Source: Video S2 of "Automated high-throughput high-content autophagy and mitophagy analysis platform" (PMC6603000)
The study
The authors put a pH-sensitive fluorescent reporter into the AAVS1 locus of human induced pluripotent stem (iPS) cells (line A13777, healthy control) and build automated image analysis to sort and count the vesicles of autophagy and mitophagy.

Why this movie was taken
It is part of the live description of autophagy in these cells; no drug treatment is mentioned for it. The cells stably express Rosella-LC3, in which the autophagy protein LC3 carries two fluorescent proteins: DsRed (red, stays fluorescent in acid) and pHluorin (green, quenched in acid). Overlap looks yellow to orange; red without green indicates an acidic compartment. The frame labels "mRFP1.2" and "EGFP" appear to be the red and green channel names, each with its own clock. Single panel, a close-up of a region of Video S1; the methods give a single confocal plane (spinning disk) for time-lapse. About 1 h 15 min of imaging, played at 25 fps; frame interval not stated. Scale bar 5 µm.

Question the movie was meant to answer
How do the LC3-labelled structures behave over time in living iPS cells, in number, shape, position and red/green signal?

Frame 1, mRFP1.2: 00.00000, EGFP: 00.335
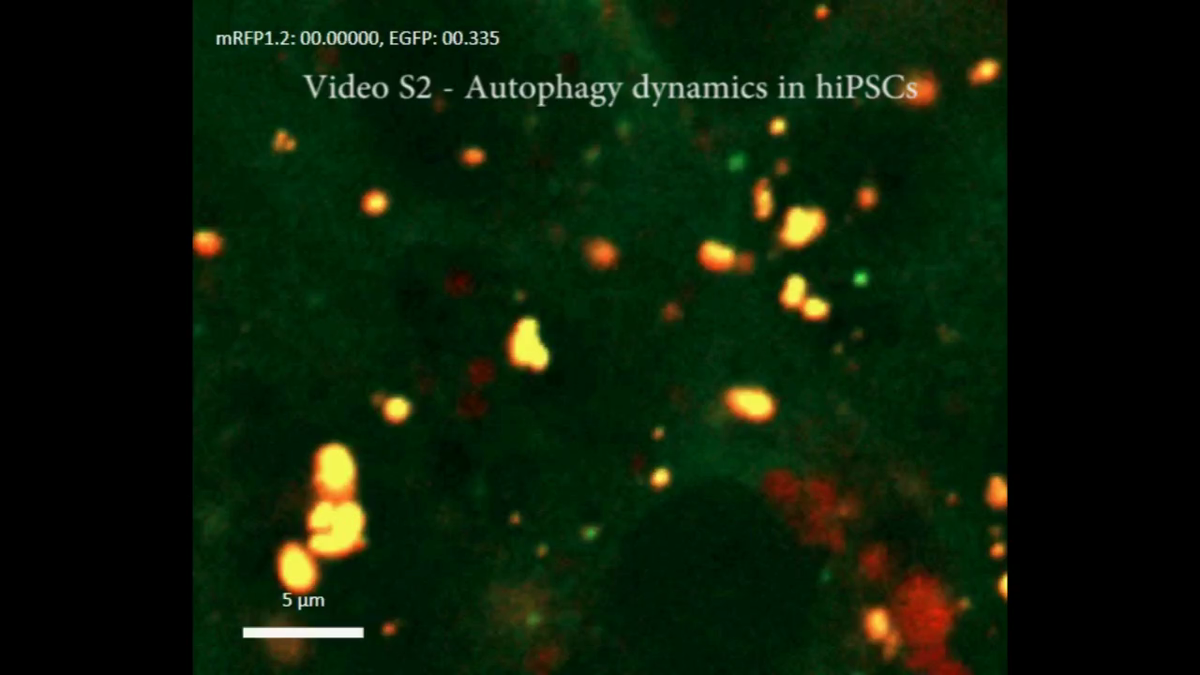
Human iPS cells run basal autophagy even without drug treatment. LC3 normally circulates in the cytosol; when a phagophore forms, LC3 is coupled to phosphatidylethanolamine in its membrane, which then closes around cargo as an autophagosome and fuses with lysosomes. Rosella-LC3 follows this route: both fluorophores shine while pH is near neutral, then acid quenches pHluorin and leaves DsRed. The movie asks how these compartments move, join and acidify over about 75 minutes.

The cells already hold several apparent stages at once. Diffuse pHluorin signal fits a cytosolic LC3 pool, excluded from a rounded area that is probably a nucleus. A few small puncta carry mainly pHluorin, probably young phagophores, although slow DsRed maturation could look the same. Most bright bodies carry both signals, so they are probably autophagosomes not yet strongly acidified. The largest, about 2 µm across and lobed or stacked, may be clustered or fusing vesicles, or reporter aggregates; saturation hides their internal structure. DsRed-dominant bodies gather beside the presumed nucleus, with fainter ones elsewhere, consistent with acidic autolysosomes. Intermediate ratios suggest partial acidification. One frame shows standing pools; it cannot give flux or the order of stages.

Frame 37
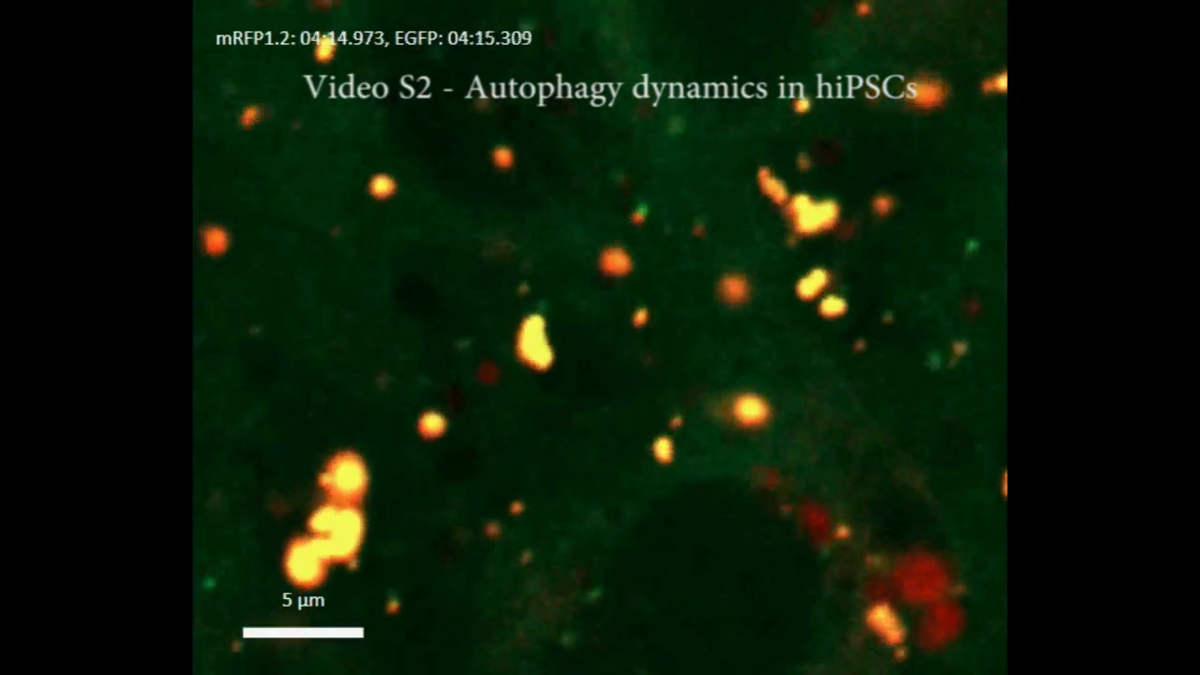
Over these four minutes the cells mostly move and regroup their LC3 compartments; no clear wave of acidification appears. The largest bodies barely travel, while small ones shift by micrometres or enter and leave the thin optical plane, probably through microtubule motors and drifting cytoplasm. An elongated LC3 body swings round until it meets a large neighbour, and the lowest member of the big stack presses against the one above. Both look like docking or crowding; fusion is unproven because the lobes remain.

One body that had a small DsRed-rich satellite rounds up and later loses pHluorin brightness. That could be acidification, but a nearby body brightens in pHluorin and then dims again, so focus or reversible pH shifts also fit. Paired pHluorin and DsRed spots may be one fast vesicle caught 0.3 s apart. A pHluorin-rich punctum disappears, by maturation or by leaving the plane. Acidic bodies beside the nucleus rearrange, with the largest persisting, as expected for long-lived autolysosomes.

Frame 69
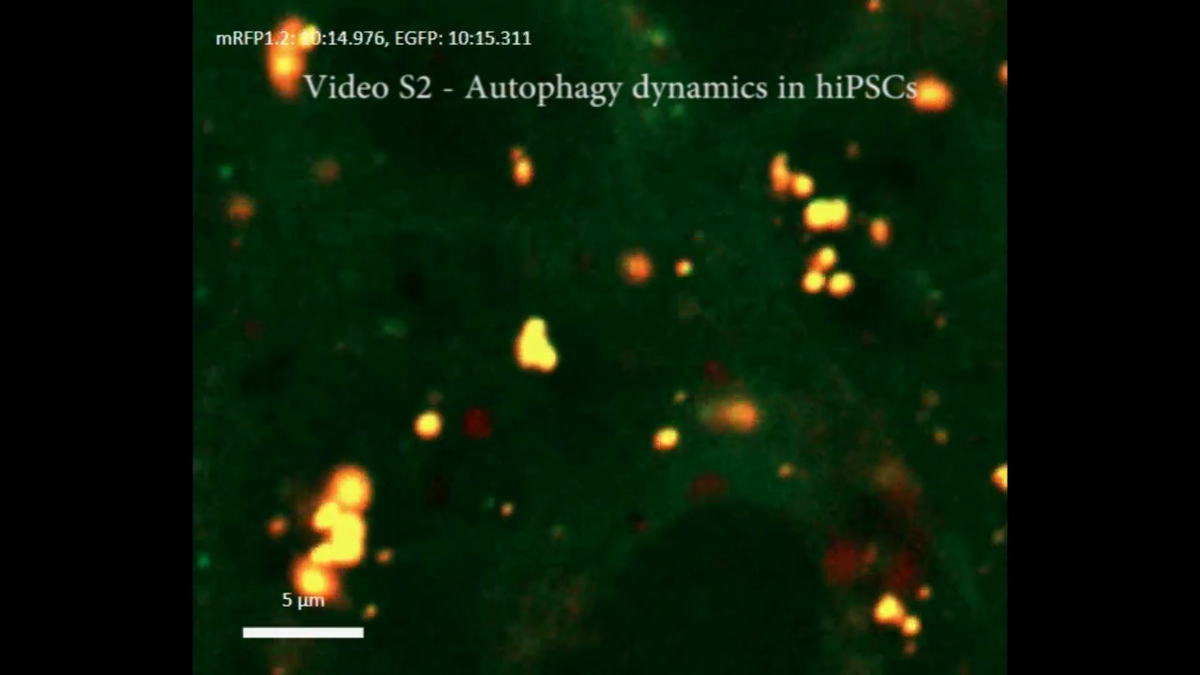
The cells keep sorting their LC3 compartments into loose clusters, and contact does not commit them to fusion. The elongated body that had docked on a large neighbour pulls away within about three minutes, as a curved rod plus a round body, so the earlier contact was tethering or crowding. Below it, one oblong body resolves into two round ones, making a trio; either two touching vesicles rotated apart or one divided. The large stack keeps its lobes, against rapid membrane merging there.

No compartment shows a convincing one-way acidification. One mid-field body fades in both signals, so it probably left the optical plane; acidification alone would spare DsRed. Another gains and then loses pHluorin brightness.

The DsRed-dominant bodies beside the presumed nucleus shift, then dim and separate after about eight minutes. This weakens my earlier reading of a persistent large autolysosome there: the cell probably moved it out of the plane, though dispersal or content loss is possible.

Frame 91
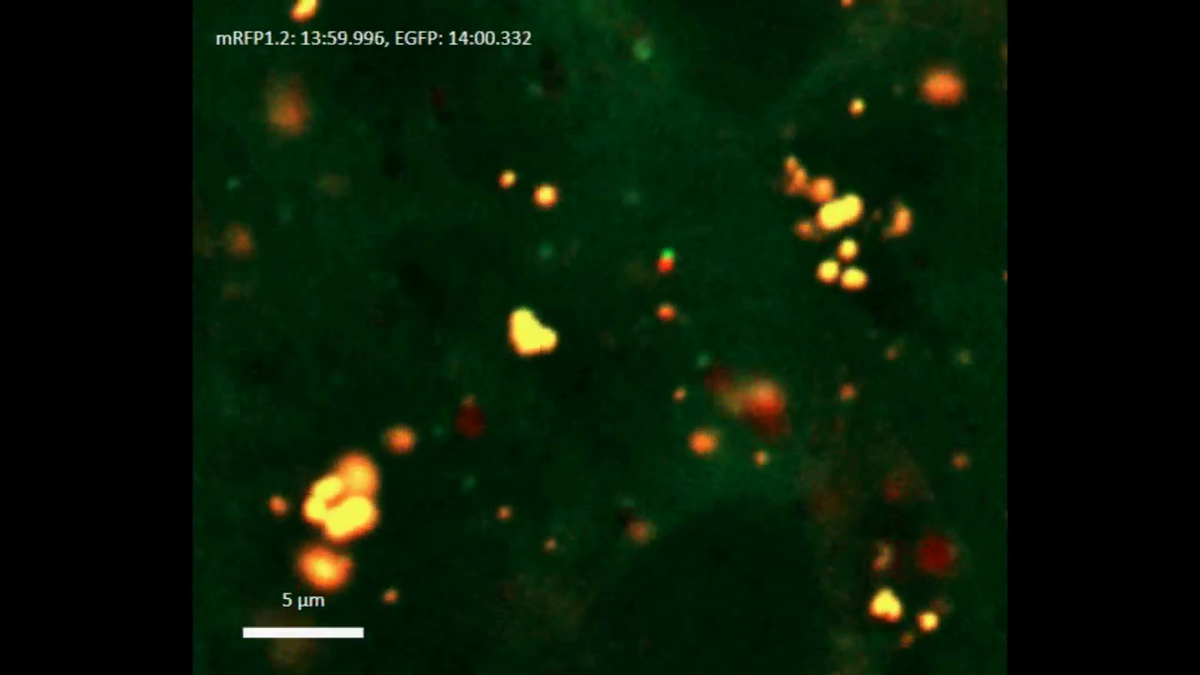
The cells separate vesicles that had stayed together, and one LC3 body becomes associated with acidic compartments. In the large stack, a gap opens between lobes and the lowest body comes free, favouring clustered vesicles over a single merged body or aggregate. An upper doublet also splits, ending over a micrometre apart.

Two small mid-field puncta travel as a pair for about three minutes, turn DsRed-rich near the end, then separate. Partial acidification is plausible, though focus could contribute. The upper one shows pHluorin and DsRed displaced by about 0.4 µm; if this is one vesicle imaged 0.3 s apart, it moves near 1 µm/s, a microtubule-motor speed.

Above the presumed nucleus, a DsRed-dominant compartment meets a mixed-signal body, which ends DsRed-richer. Lysosome docking or fusion is possible, but the body also dimmed and recovered, so overlap in depth remains possible. A strong DsRed body beside the nucleus argues against wholesale content loss there.

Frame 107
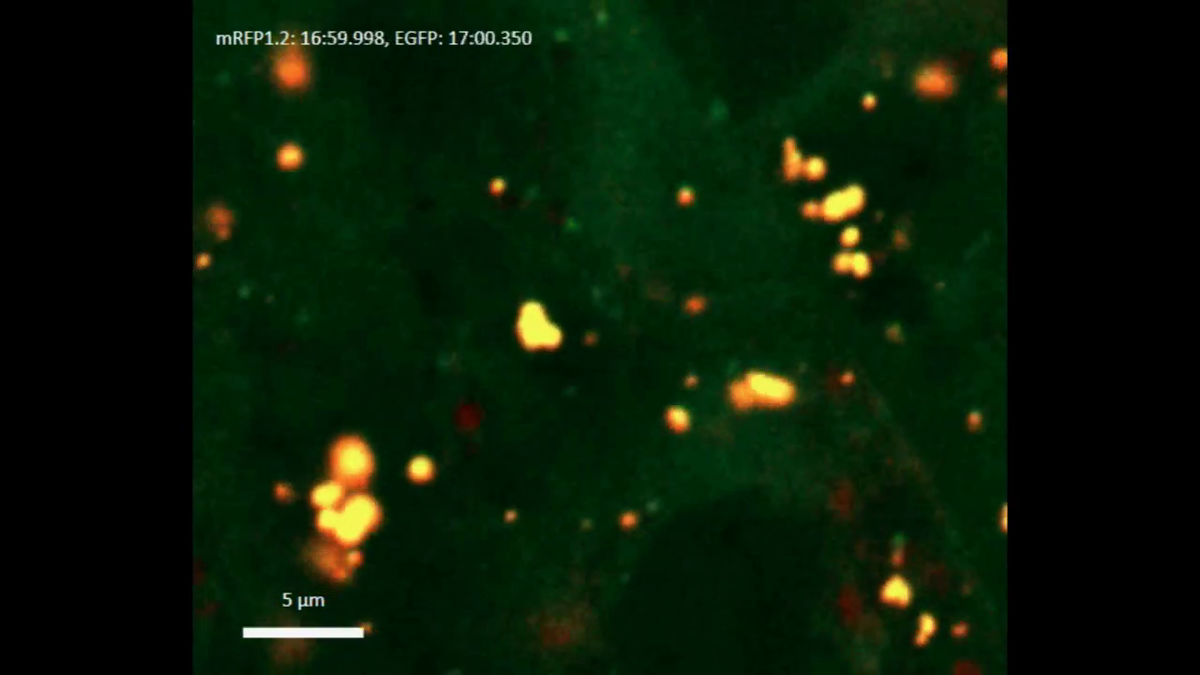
The cells keep most LC3 compartments mobile and near neutral, and the suspected lysosome encounter above the presumed nucleus does not end in lasting acidification. There, the mixed-signal body resolves into a lobed structure that gains pHluorin brightness along with DsRed, the opposite of acid quenching; movement into the optical plane is the likeliest reason. A faint DsRed-dominant compartment appears around it, and by about 16 minutes one lies clear of it. That favours passing contact or overlap over full fusion; brief content exchange cannot be excluded.

The fast mid-field punctum reverses the order of its displaced pHluorin and DsRed images within 30 seconds, then shows them overlapping. This supports one vesicle moving back and forth, probably on microtubules. Its persistent pHluorin weakens my earlier suggestion that it had partially acidified.

In the large cluster, the freed lowest body touches its neighbours again, then fades in both signals, probably leaving the plane. Separation there is reversible.

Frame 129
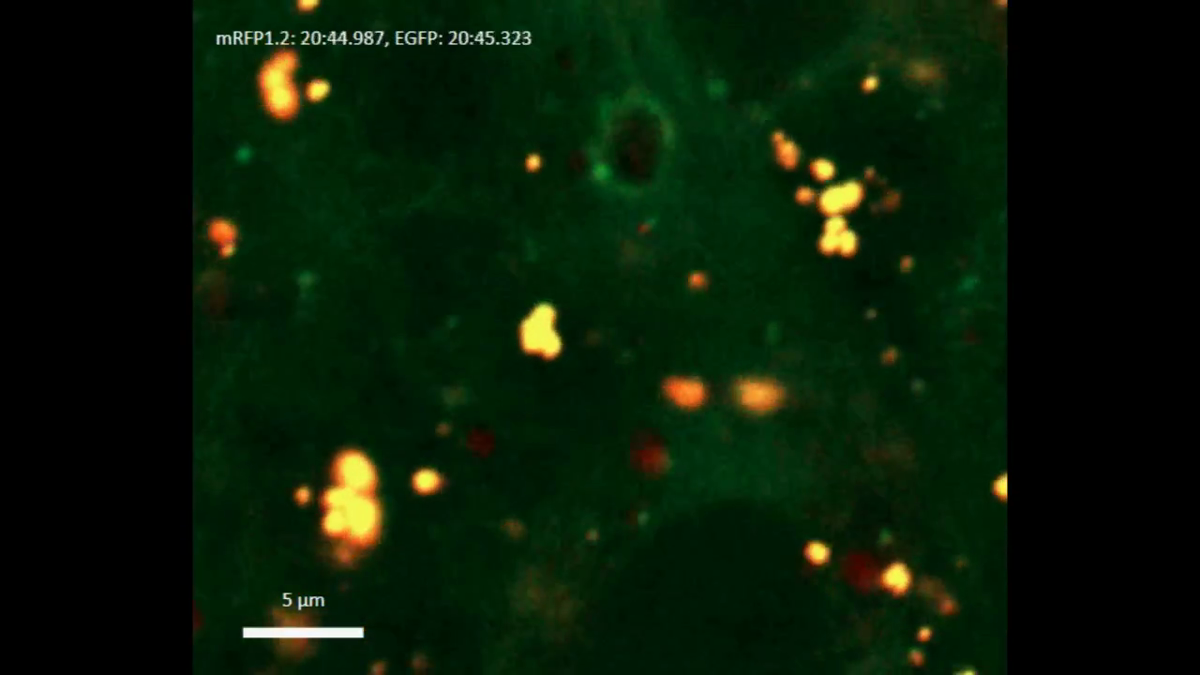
A cell now shows a large, pHluorin-rimmed compartment: a hazy patch at about 19:15 resolves by 20:00 into a ring roughly 3 by 4 µm around a darker interior, with a pHluorin-rich punctum beside its rim by the end. The rim closes all the way round and reaches about 1.7 times the surrounding cytosol, so it is probably LC3 on a membrane rather than compressed cytoplasm. The compartment is probably a fluid-filled vacuole, such as a macropinosome or phagosome, excluding cytosolic reporter; LC3 is attached to macropinosomes in fibroblasts (PMC5813257), although an unusually large autophagosome is also possible. The structure may have swelled or risen into the plane; its faint DsRed interior, possibly out-of-focus light, does not establish acidification.

Above the presumed nucleus, the cell rearranges its lobed LC3 compartment, leaving two bodies about 3 µm apart. The nearer newcomer probably came from regrouping small vesicles, though their paths are ambiguous. Both look DsRed-richer than the earlier bright lobe, so partial acidification is possible, but defocus fits too. Near the nucleus, a DsRed-dominant compartment lies against a mixed-signal body that keeps its pHluorin, showing proximity without visible quenching.

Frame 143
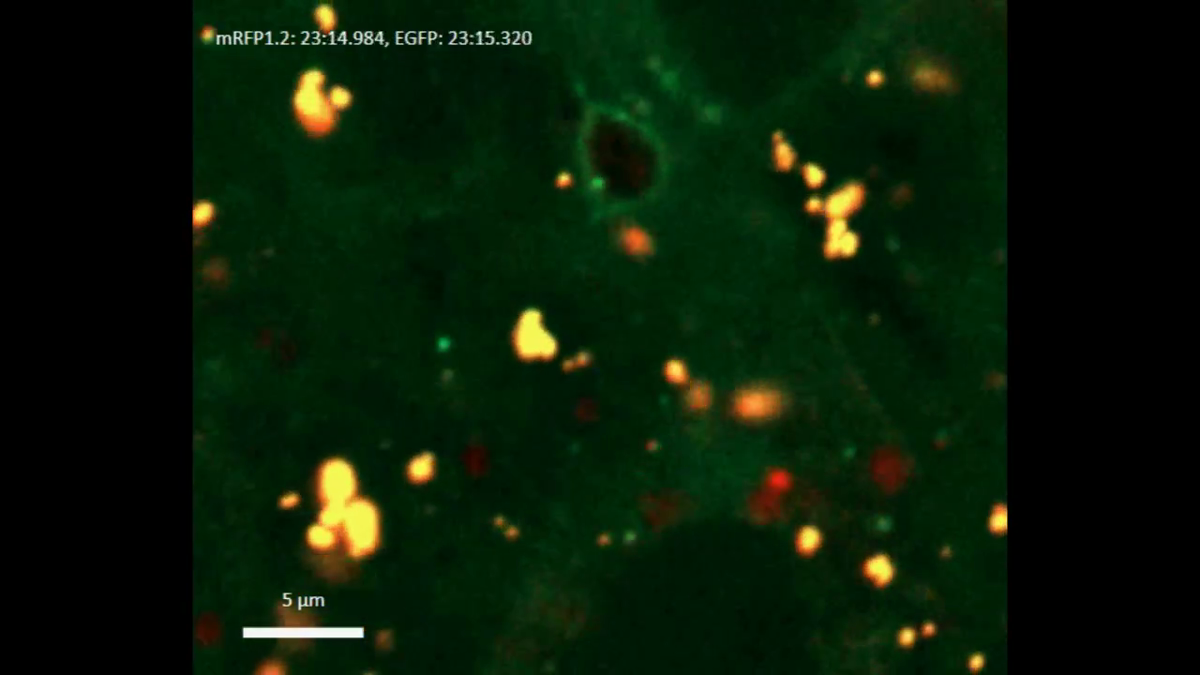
The cell keeps its pHluorin-rimmed compartment for the whole 2.5 minutes, so it is not a brief flash of cytoplasm. Its dark interior becomes better defined and its outline turns more angular by the end, as expected of a soft, fluid-filled vacuole pressed by moving cytoplasm. The pHluorin-rich punctum stays at or just inside the rim; it may be a young LC3 structure, but its attachment is unproven.

In the mid-field, the DsRed-rich body gives way by 22:00 to two small bodies with strong pHluorin, which touch, then part. That corrects my suggestion of partial acidification there: defocus or overlap fits better. The lobed body at upper left likewise loses pHluorin brightness and regains it within a minute.

Just above the presumed nucleus, a bright, almost pHluorin-free DsRed spot appears in the last 30 seconds beside a dimmer DsRed-dominant body. It is probably an acidic autolysosome entering the plane, since no mixed-signal precursor is seen converting. In the large stack, a small body separates at one side, while the main lobes stay unmerged.

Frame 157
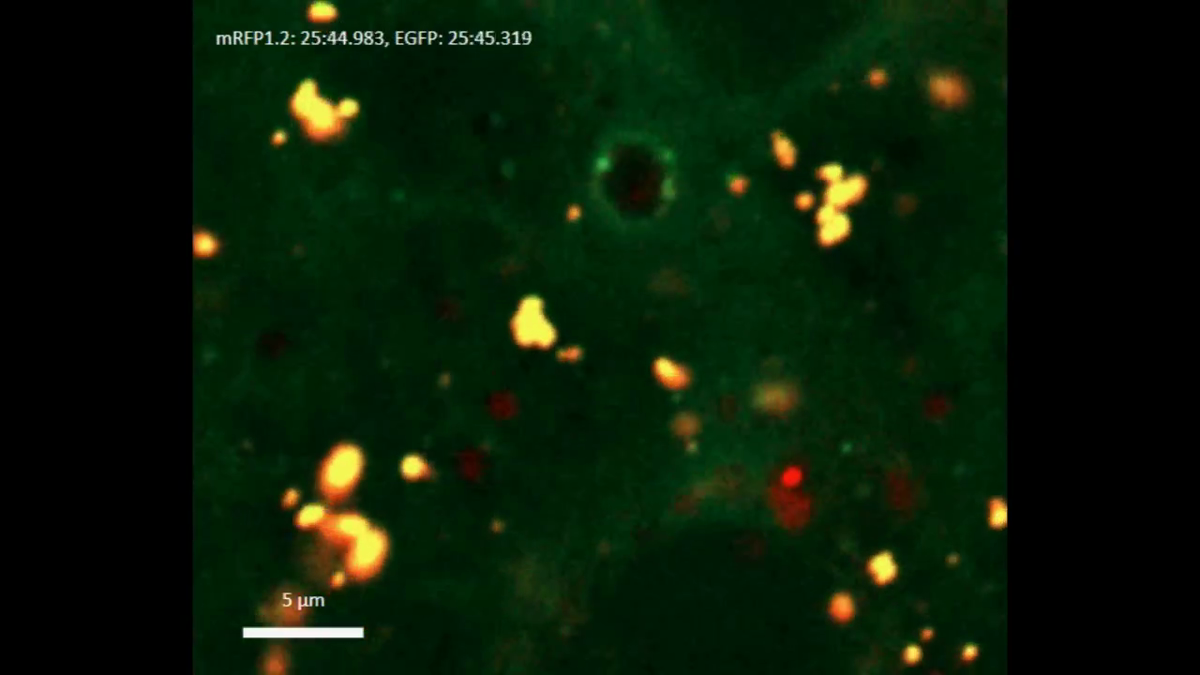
The cell rearranges its large LC3 cluster without lasting fusion. The upper body parts from the lower ones by about 24:15, while these line up into one smooth arc by 24:45. Membrane merging looked possible there, but the arc's end separates again by 25:45, so saturated signal probably hid the borders between touching vesicles. A nearby body keeps a small satellite that swings around it, suggesting a tether.

The pHluorin-rimmed vacuole seems to shrink at 24:00, then regains a rim about 3 µm across by 24:45. So quick a recovery favours its edge crossing the plane over collapse and regrowth. Several pHluorin-rich puncta end on the rim, possibly LC3 being added there or small vesicles docking.

Above the presumed nucleus, the bright acidic spot and its dimmer partner stay together, suggesting one compartment or a docked pair. A mixed-signal body touches them without visible quenching, then leaves; probably the same body ends DsRed-richer below, so delayed acidification is possible, though focus could explain it.

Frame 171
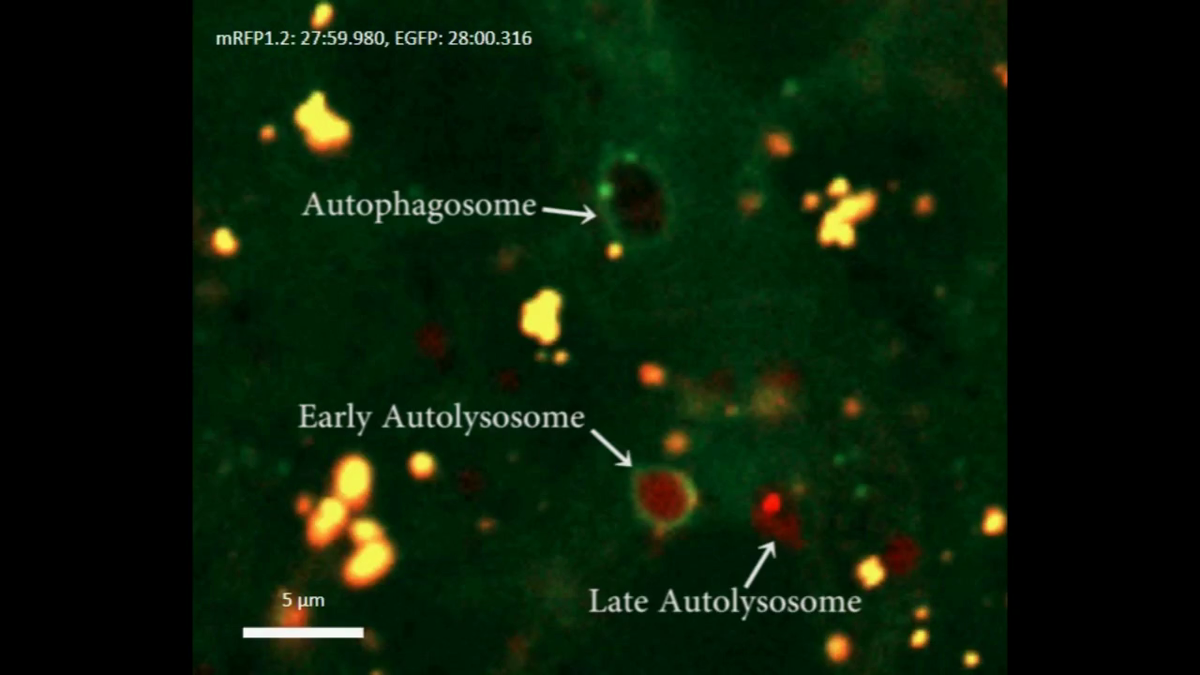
The cell now shows LC3 on the edge of an apparently acidic compartment. Just above the presumed nucleus, a hazy patch beside the DsRed-dominant pair resolves by 26:15 into a body about 2.5 µm wide, with a DsRed-rich interior and a rim that keeps pHluorin; it blurs at 26:45 and is sharp again at 27:00. The authors label it an early autolysosome. Acid probably quenches pHluorin in the lumen, while LC3 on the outer face still meets neutral cytosol. It probably rose into the plane already acidified, since no neutral lumen is seen converting.

A faint DsRed-dominant strand spans the gap to the pair, labelled a late autolysosome, at 26:15, and the two press directly together at 27:00; by 28:00 they lie over 4 µm apart. Both keep their distinct signals, so contact did not produce full fusion.

The authors call the pHluorin-rimmed vacuole an autophagosome, against my macropinosome or phagosome guess; its 3 µm size is unusually large, and the movie cannot settle its origin. It again shrinks and recovers within a minute, fitting movement through the plane. The large cluster's arc opens into separate bodies, confirming that its members were only touching.

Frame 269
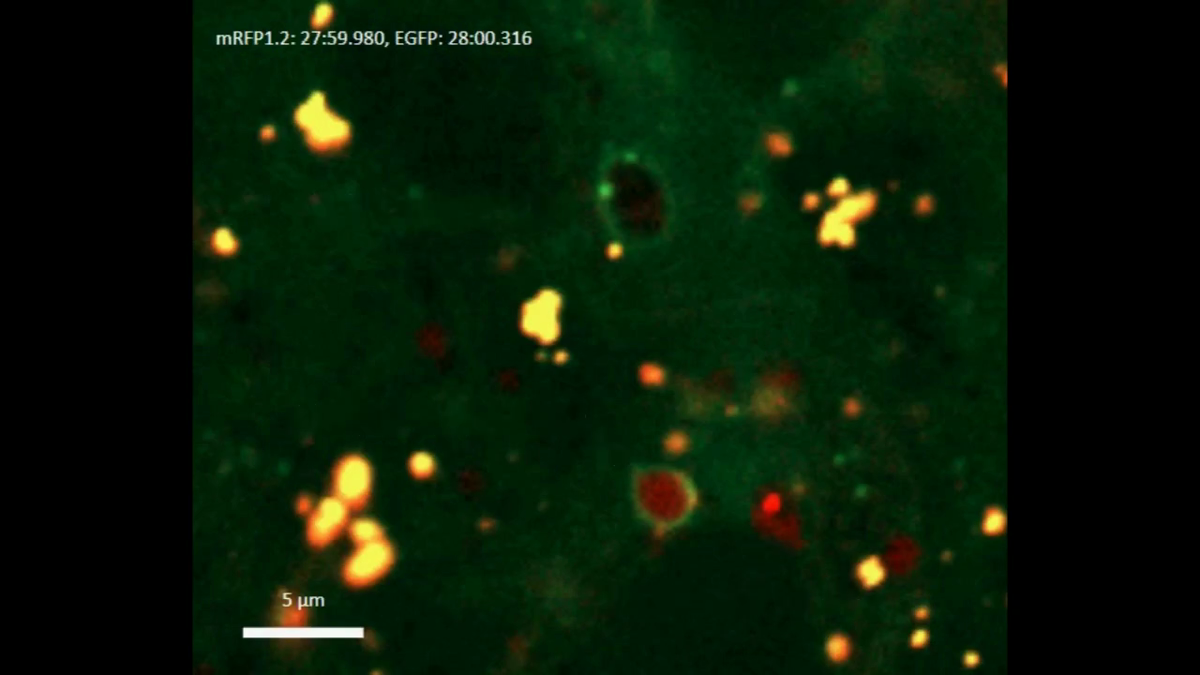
The cells have not advanced: both clocks still read 28:00, so this is the same moment held while the authors' labels are shown and then removed. The unchanged vesicles therefore say nothing about stability, docking or acidification rate.

The held image does show that the cells contain the three labelled states at once: a pHluorin-rimmed compartment with a dark interior, a body with a DsRed-rich lumen and a rim that keeps pHluorin, and a compartment almost without pHluorin. This fits a series of increasing acidity, but the stages are read from signal ratio and shape in different vesicles, and no single vesicle has been followed through them here.

With the labels gone, the two autolysosomes are seen to lie along the upper border of the dark, reporter-poor area that is presumably the nucleus. Late compartments commonly gather near the nucleus in other cells, by dynein transport along microtubules.

